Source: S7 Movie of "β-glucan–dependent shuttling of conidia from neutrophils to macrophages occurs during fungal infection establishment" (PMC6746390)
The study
The authors inject fungal spores (conidia) into the tail muscle (a somite) of zebrafish embryos about 52 h after fertilisation, and film by live confocal microscopy how neutrophils and macrophages deal with individual spores in the first hours of infection.

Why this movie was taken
It collects example clips from experiments with conidia of an Aspergillus fumigatus triple mutant (Δgel1Δgel7Δcwh41) that has less β-glucan in its cell wall. Neutrophils are green (EGFP), macrophages red (mCherry), conidia blue (calcofluor stain); the caption does not restate the colours, which are taken from the paper's other zebrafish movies. After a title card, three clips (A-C) are expected to run one after another, each from a different example. White arrows mark conidia of interest. The clock at lower right appears to be min:s and probably differs between clips. Z-stacks were taken continuously, typically about 33 s each. Scale bar 20 µm in the last clip.

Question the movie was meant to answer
Where is each marked conidium over time (in a neutrophil, in a macrophage, or outside cells), and if its location changes, how and when, and what are the nearby cells doing?

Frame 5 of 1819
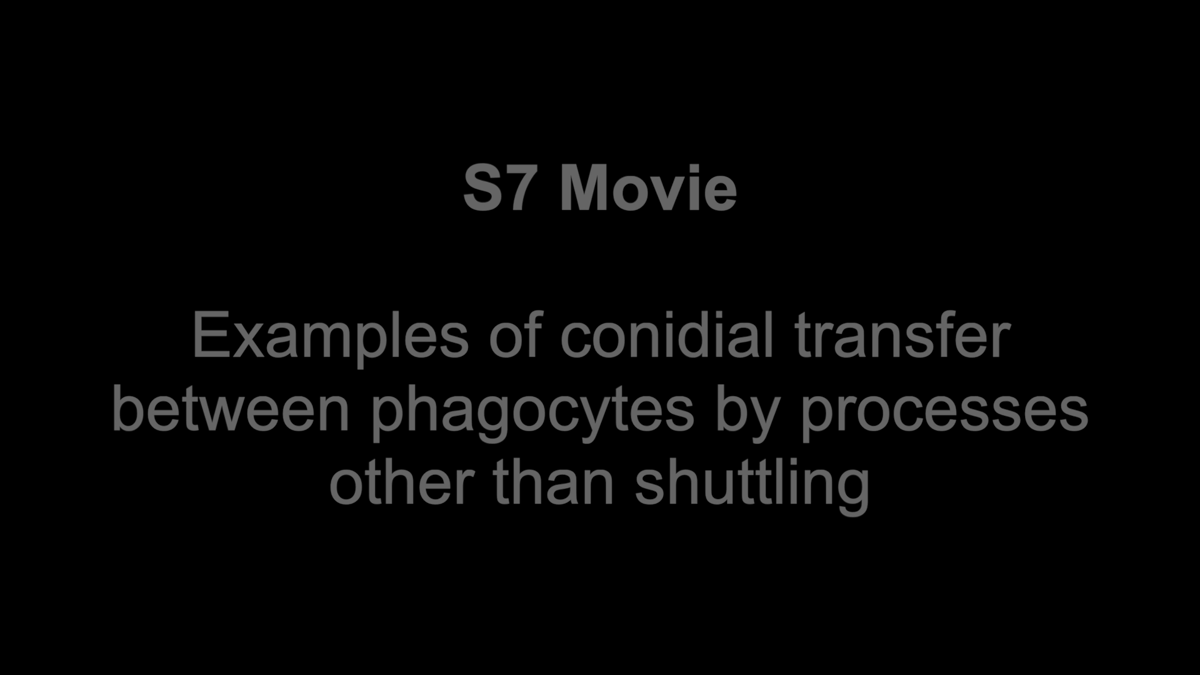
Neutrophils and macrophages are the first responders to *Aspergillus* conidia placed in the muscle of a zebrafish embryo, at an age when adaptive immunity is not yet working, so clearance depends on these two phagocytes. Conidia are only about 2-3 µm across, so either cell can wrap one in membrane and enclose it in a phagosome. In other work, receptors such as Dectin-1 in mammals recognise fungal β-glucan and trigger uptake, while neutrophils kill with oxidants and granule proteins and macrophages mainly by acidifying the phagosome. A conidium that survives may germinate or be sheltered inside its host cell.

Engulfment need not be final. The title card announces conidia that change phagocyte "by processes other than shuttling", where shuttling probably means direct handover between two living cells in contact. Alternatives include expulsion followed by fresh uptake, release from a dying cell, or engulfment of a whole spore-laden cell. The triple mutant's reduced β-glucan tests whether that wall signal influences such exchanges, although these clips alone cannot show it without a wild-type comparison.

No tissue is visible yet, so the starting host of each marked conidium is unknown. EGFP neutrophils, mCherry macrophages and calcofluor-stained conidia should reveal it, though with stacks about 33 s apart a quick transfer could fall between time points.

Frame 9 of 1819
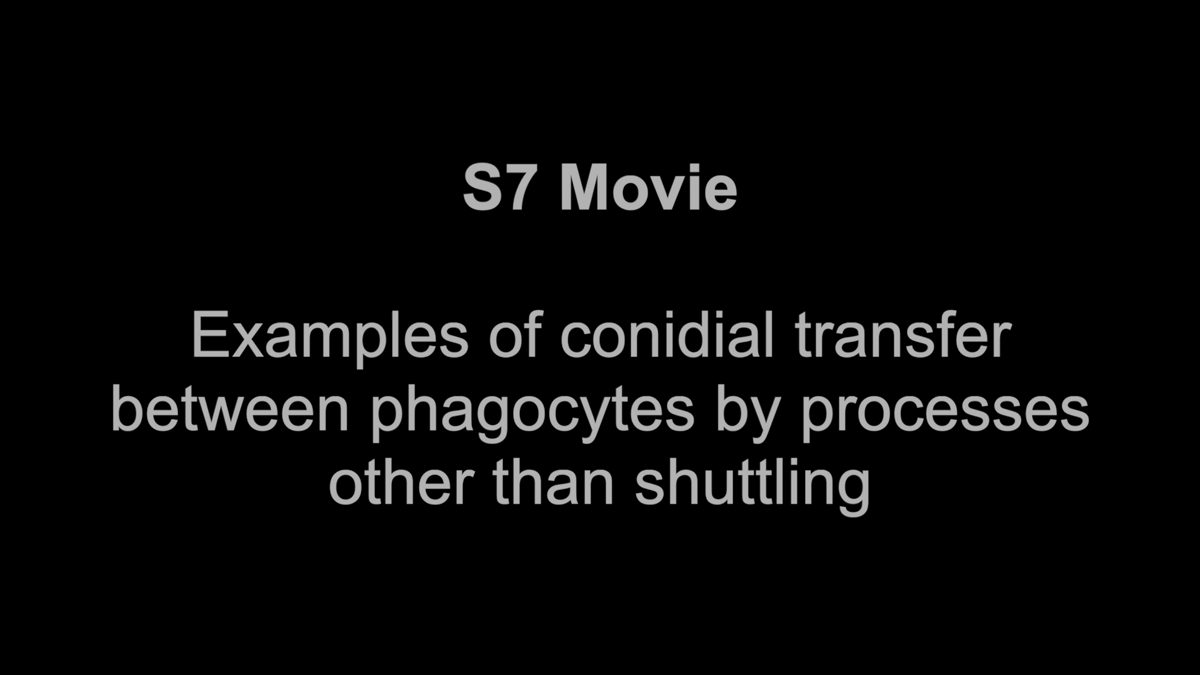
The phagocytes and conidia have not yet come into view: only the title card is showing, so this interval says nothing about where any marked conidium sits or which cell holds it. The alternatives raised earlier, expulsion and fresh uptake, release from a dying host, or engulfment of a spore-laden cell, all remain open.

They should be separable once the tissue appears. A conidium that is expelled should spend time with neither EGFP nor mCherry around it, a dying host should round up, fragment or lose its fluorescence before the spore moves on, and engulfment of a whole cell or fragment should carry the first host's fluorescent protein into the second along with the conidium.

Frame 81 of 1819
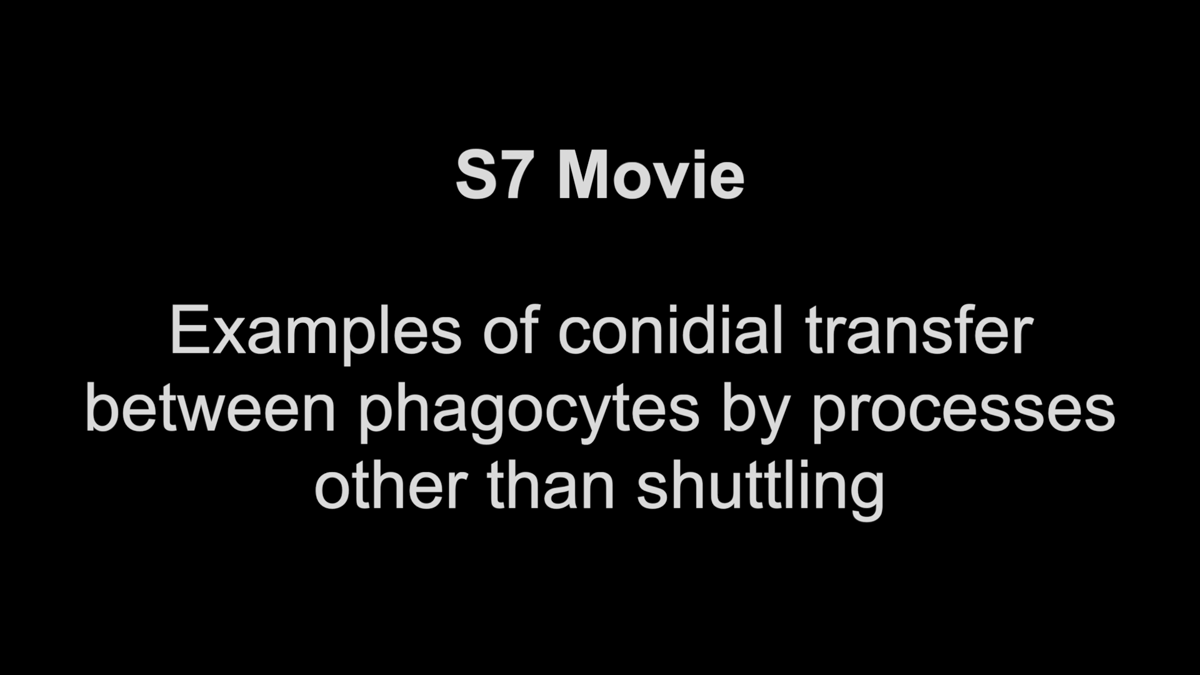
The neutrophils, macrophages and conidia are still out of view, because the title card runs through this whole interval and no biological time has passed. The starting host of each marked conidium therefore remains unknown, and none of the transfer routes raised earlier gains or loses support.

One caution applies once tissue appears. Calcofluor binds cell-wall chitin and other β-linked polysaccharides and was put on the conidia as a stain, so it reports where a spore is, not whether it is alive. Likewise, EGFP or mCherry overlying a conidium could mean a phagosome inside that cell or merely a cell lying above or below it. Firmer evidence of uptake would be a conidium that travels with a moving phagocyte over several stacks, or that sits in a dark gap within the cell's cytoplasmic fluorescence.

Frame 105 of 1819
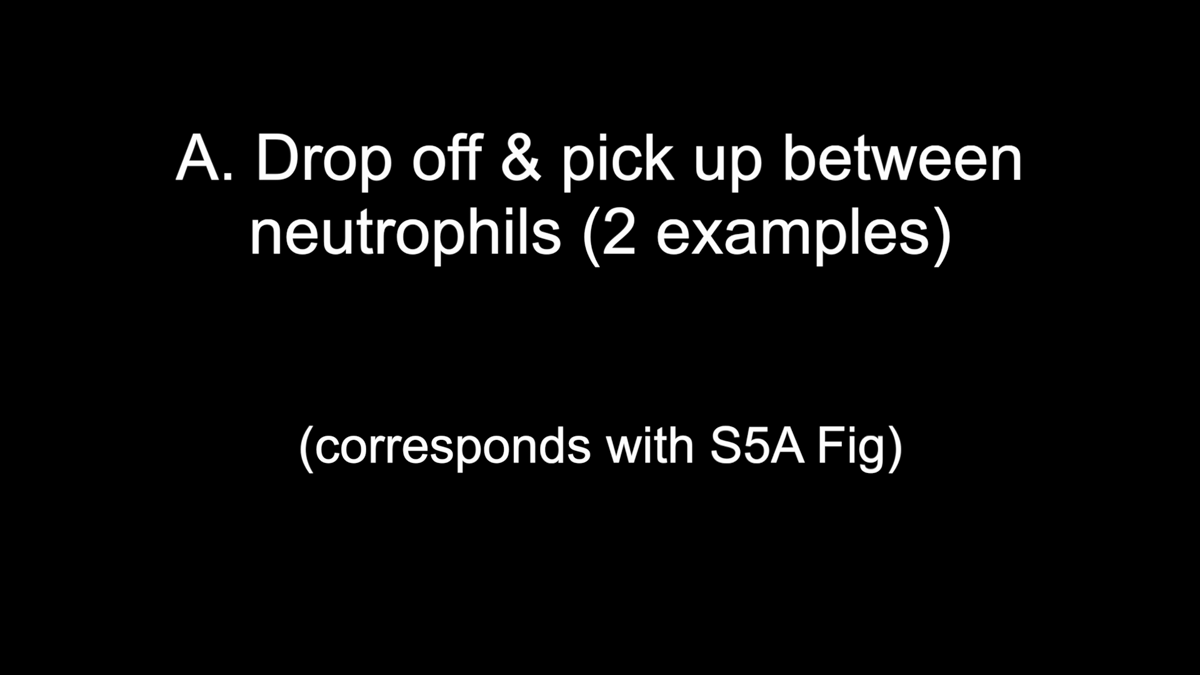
Neutrophils are announced as both donor and recipient in the first clip: the new card reads "Drop off & pick up between neutrophils (2 examples)", so the authors interpret it as one neutrophil releasing a conidium and another then taking it up. No cells are in view yet, so this is their reading and not something the movie has shown.

Such a release could be non-lytic expulsion, in which the phagosome fuses with the plasma membrane and the neutrophil survives, or the loss of a conidium that was only stuck to the surface or never fully enclosed. If the donor crawls away intact, its death becomes unlikely as the cause.

Because both cells carry EGFP, colour cannot tell donor from recipient. The case will rest on following each neutrophil's path and on seeing the conidium lie free between them; a gap shorter than one stack, about 33 s, could make drop-off look like direct handover.

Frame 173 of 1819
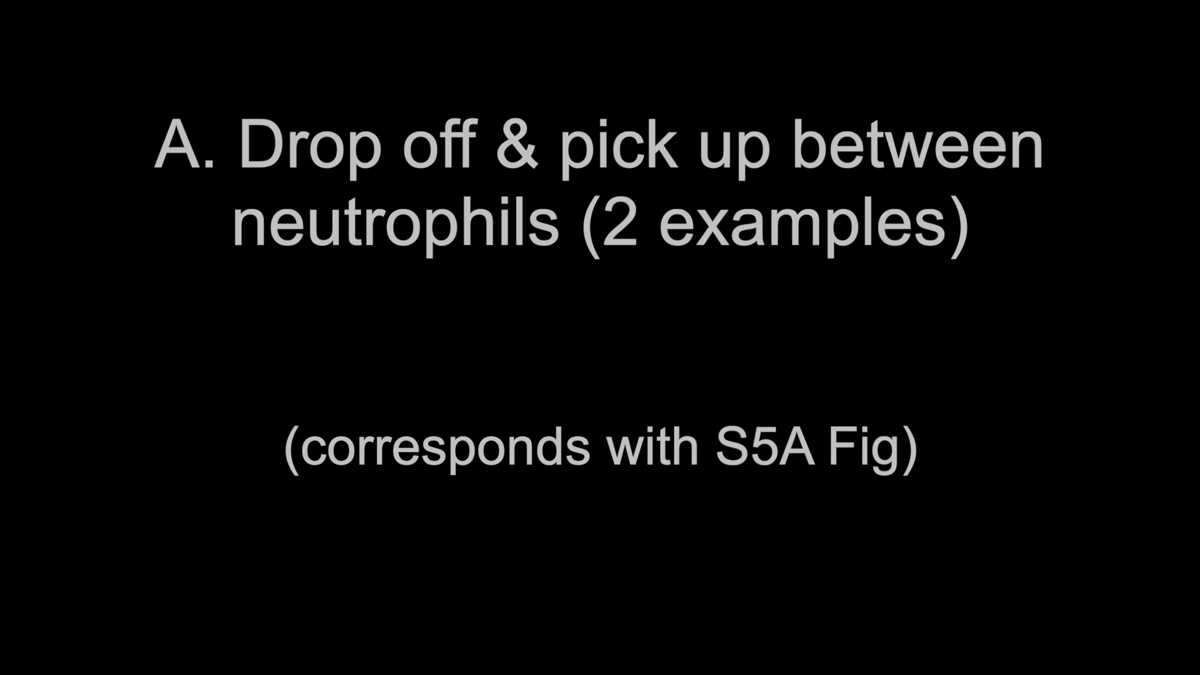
The neutrophils and conidia of the first clip are still hidden behind its title card, which is only now beginning to fade, so no biological time has passed and neither the drop-off nor the pick-up has been shown.

When the tissue appears, the first thing to establish is whether the marked conidium really starts inside a neutrophil, because a spore merely stuck to the cell surface could be shed without any phagosome having to fuse with the plasma membrane. The second is how long it lies free. A conidium has no motility of its own, so a released one should stay roughly where it was left while the donor crawls on, and any later directed movement would point to a new carrier. A donor that returned and took up the same conidium again could look like a pick-up by a second neutrophil, so both cells need to be followed continuously.

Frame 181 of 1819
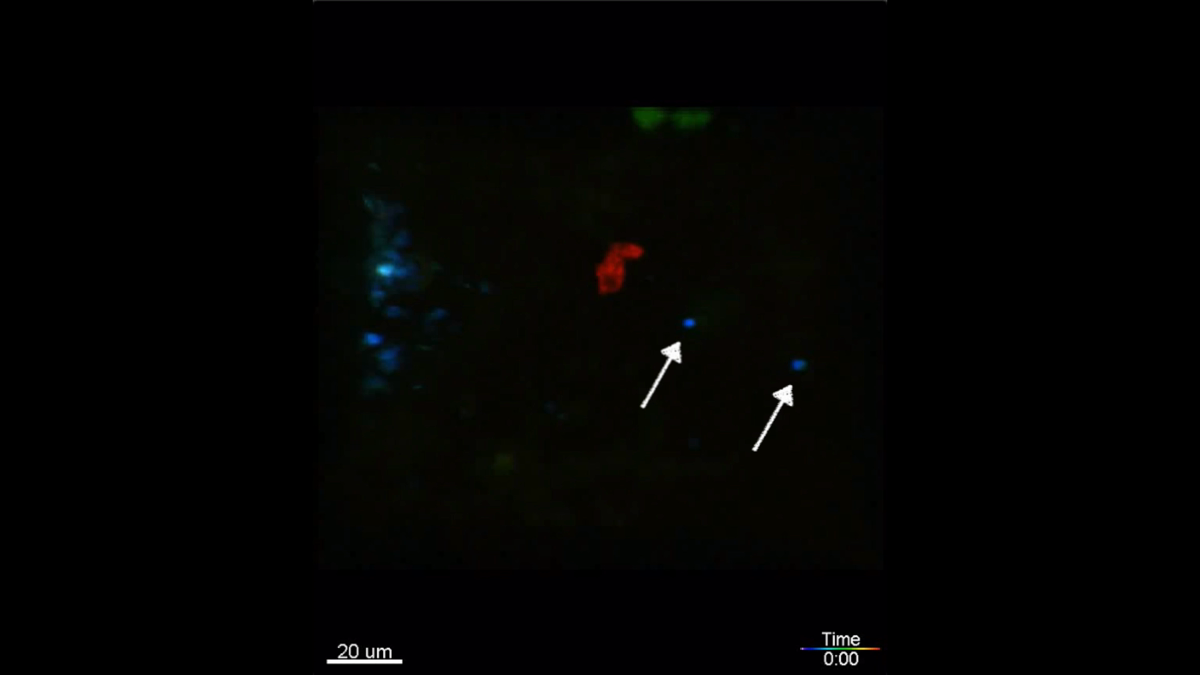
The two marked conidia start this clip apparently free in the tissue: neither has a clear EGFP or mCherry cell body around it at 0:00. A very faint EGFP haze beside the conidium nearer the macrophage could be a dim or out-of-plane neutrophil, so extracellular is only the likelier reading for that one.

The closest obvious phagocyte is a macrophage with a short protrusion, roughly 20 µm from that conidium and carrying no visible spore. The brighter neutrophils, two lobes that may be one cell or two, sit about 55 µm away at the edge of the imaged area. Most calcofluor signal remains in a dense cluster, presumably the injection site, some 80 µm or more from the marked spores. Injection fluid may have scattered these two, or a phagocyte may have dropped them before filming; a single time point cannot decide. If they are free, a neutrophil must first collect one before the announced drop-off can be seen.

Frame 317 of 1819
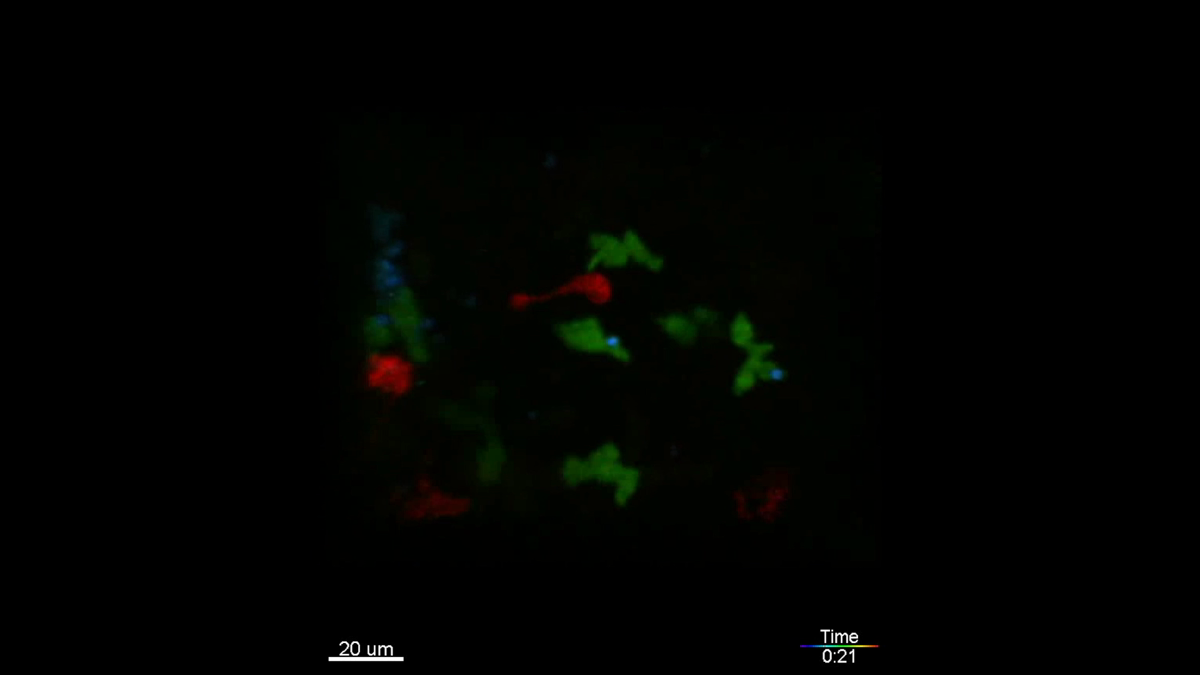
Neutrophils are arriving in the muscle, and the marked conidium nearer the macrophage is collected only at a second attempt. A first neutrophil covers it from 0:10 to 0:12, has it at its trailing end at 0:13, and leaves it bare and almost unmoved at 0:14. A second neutrophil reaches it at 0:16, encloses it in EGFP from 0:17, and by 0:21 has moved with it about 17 µm toward the injection site, so the spore is now probably being carried. The first pass could be overlap in depth, surface contact or a failed engulfment. The dim EGFP cell beside the spore's old position stays there without it, so it is probably a deeper neutrophil that took no part.

A neutrophil overlies the other conidium at 0:08, and neutrophils touch it at 0:09-0:11 and again at 0:21, but it lies free in between and barely moves, which suggests probing or attachment without stable uptake.

The original macrophage rounds, then extends a long process toward the injection site without visibly taking either spore, while other macrophages arrive there. The clock is probably h:min, since 21 s is shorter than one stack.

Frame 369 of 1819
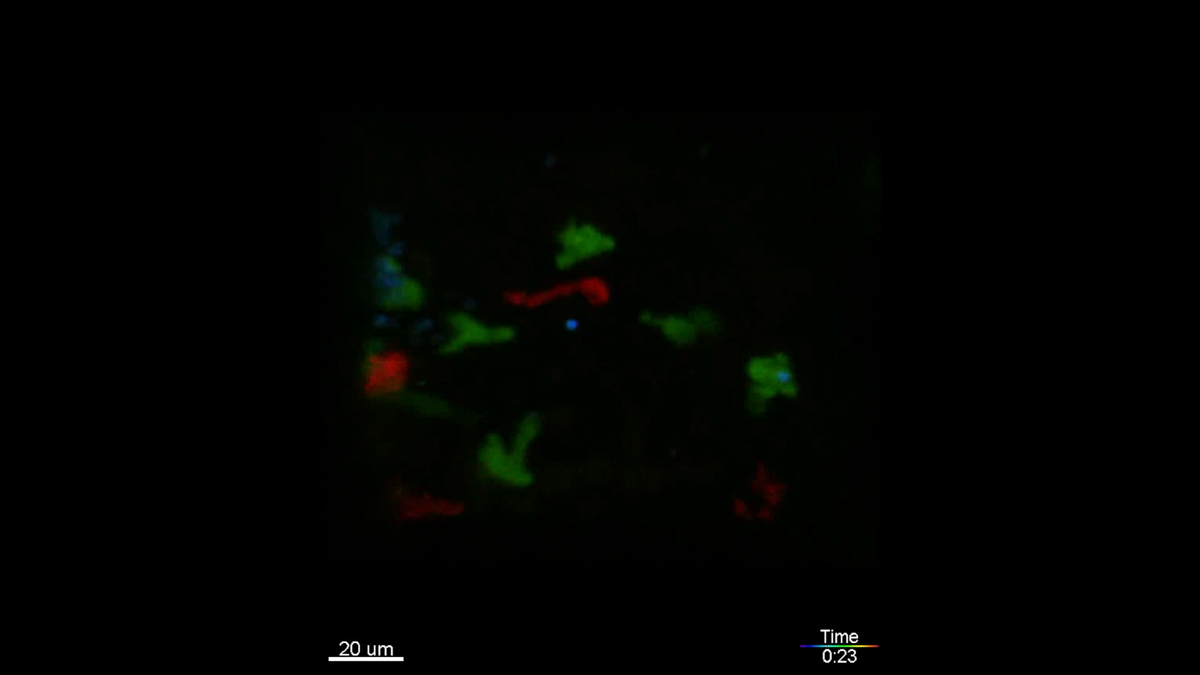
The neutrophil carrying the conidium near the macrophage lets it go and survives. By 0:22 the cell has stretched toward the injection site with the spore at the tip of its trailing tail, some 10 µm further along. At 0:23 the spore lies bare within about 3 µm of that spot, while the intact donor has crawled on, leaving a gap of about 16 µm. This rules against both lysis and direct handover. Either a phagosome opened at the rear, or a spore only stuck to the surface was swept back along the cell and shed. The nearby macrophage, about 6 µm away, does not visibly take it.

The other conidium now sits well inside a neutrophil's EGFP outline at 0:22 and 0:23, marked by the authors as uptake, so the contact at 0:21 was probably the start of engulfment rather than mere probing. The spore has barely moved, so the neutrophil came to it, and being carried would be firmer proof.

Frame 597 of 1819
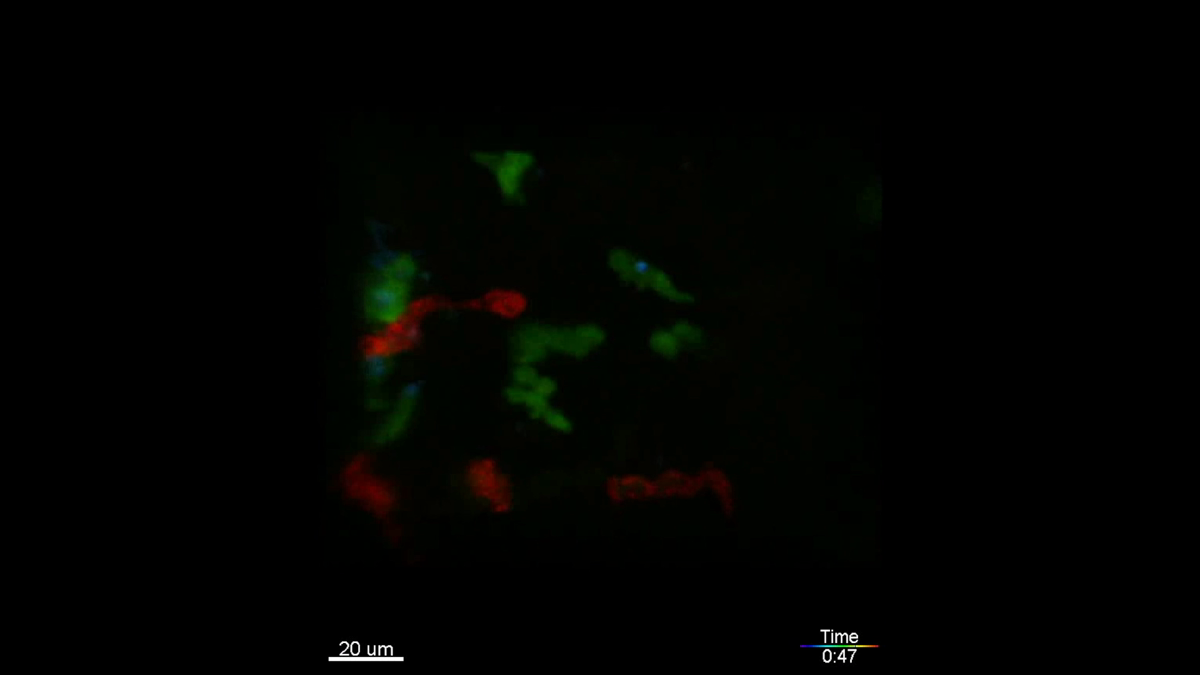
Neutrophils now complete the drop-off and pick-up for both conidia. The first spore lies free and almost unmoved in every stack from 0:23 to 0:33, then sits inside a neutrophil at 0:34. This cell probably came from the group on the far side, one of whose cells was stretching toward the spore at 0:33, since the donor had left toward the injection site. By 0:46 it has carried the spore over 30 µm to the injection site, at its trailing tip.

The second spore moved about 30 µm with its neutrophil by 0:32, which confirms stable association. At 0:42 it sits at the end of that cell's thin tail, as the first did before release. It then lies bare and still for three stacks, 0:43 to 0:45, while the intact donor crawls off and a dimmer neutrophil approaches from the opposite side. At 0:46 this newcomer holds the spore, with the donor some 40 µm away, and at 0:47 the spore is within its body, so donor and recipient are clearly different cells. Rear release recurs, but whether from a phagosome or the surface is unresolved. The nearby macrophage takes neither spore, although another at the injection site appears to contain calcofluor-stained material.

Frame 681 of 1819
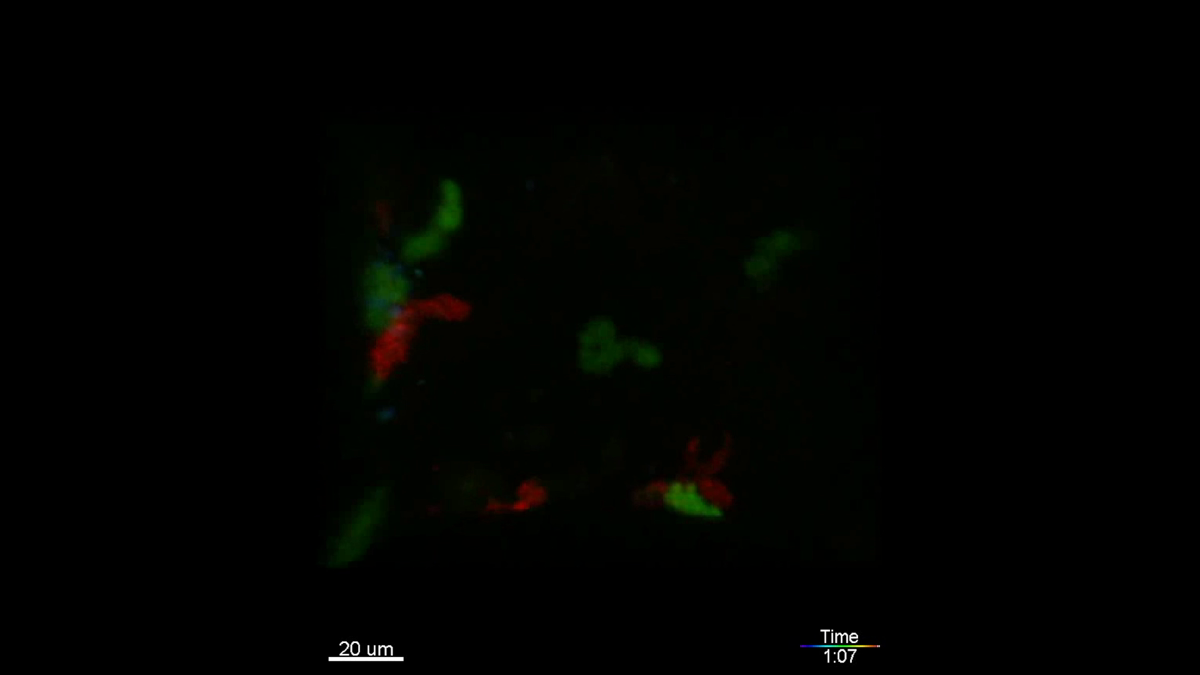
Neutrophils bring the second conidium to the injection site as well. At 0:50 its carrier has moved about 20 µm with the spore at its rear, and by 0:54 the cell has stretched roughly 40 µm further and touches the swarm, with the spore still at its trailing tip. Cargo held at the rear is now a repeated pattern, probably because cytoplasmic flow in a polarised, crawling cell sweeps phagosomes or attached particles backward. Release is not shown this time: from 0:57 the spore cannot be told apart from the others in the cluster.

The first conidium was probably dropped a second time. By 0:49 a calcofluor spot lies bare a few µm from its last position, with its carrier gone, and it stays almost still to 1:07, although phagocytes pass close to it.

The macrophage that ignored both spores first pulls back its process, then shifts some 15 µm toward the cluster and touches it again. From 1:02 another macrophage already at the cluster stretches up to meet it, so the broad mCherry patch at 1:07 is probably two cells in contact. It overlaps calcofluor signal, perhaps because spores have been engulfed there. Most other neutrophils converge on the site or leave view, and new ones appear by 1:07 without visible cargo.

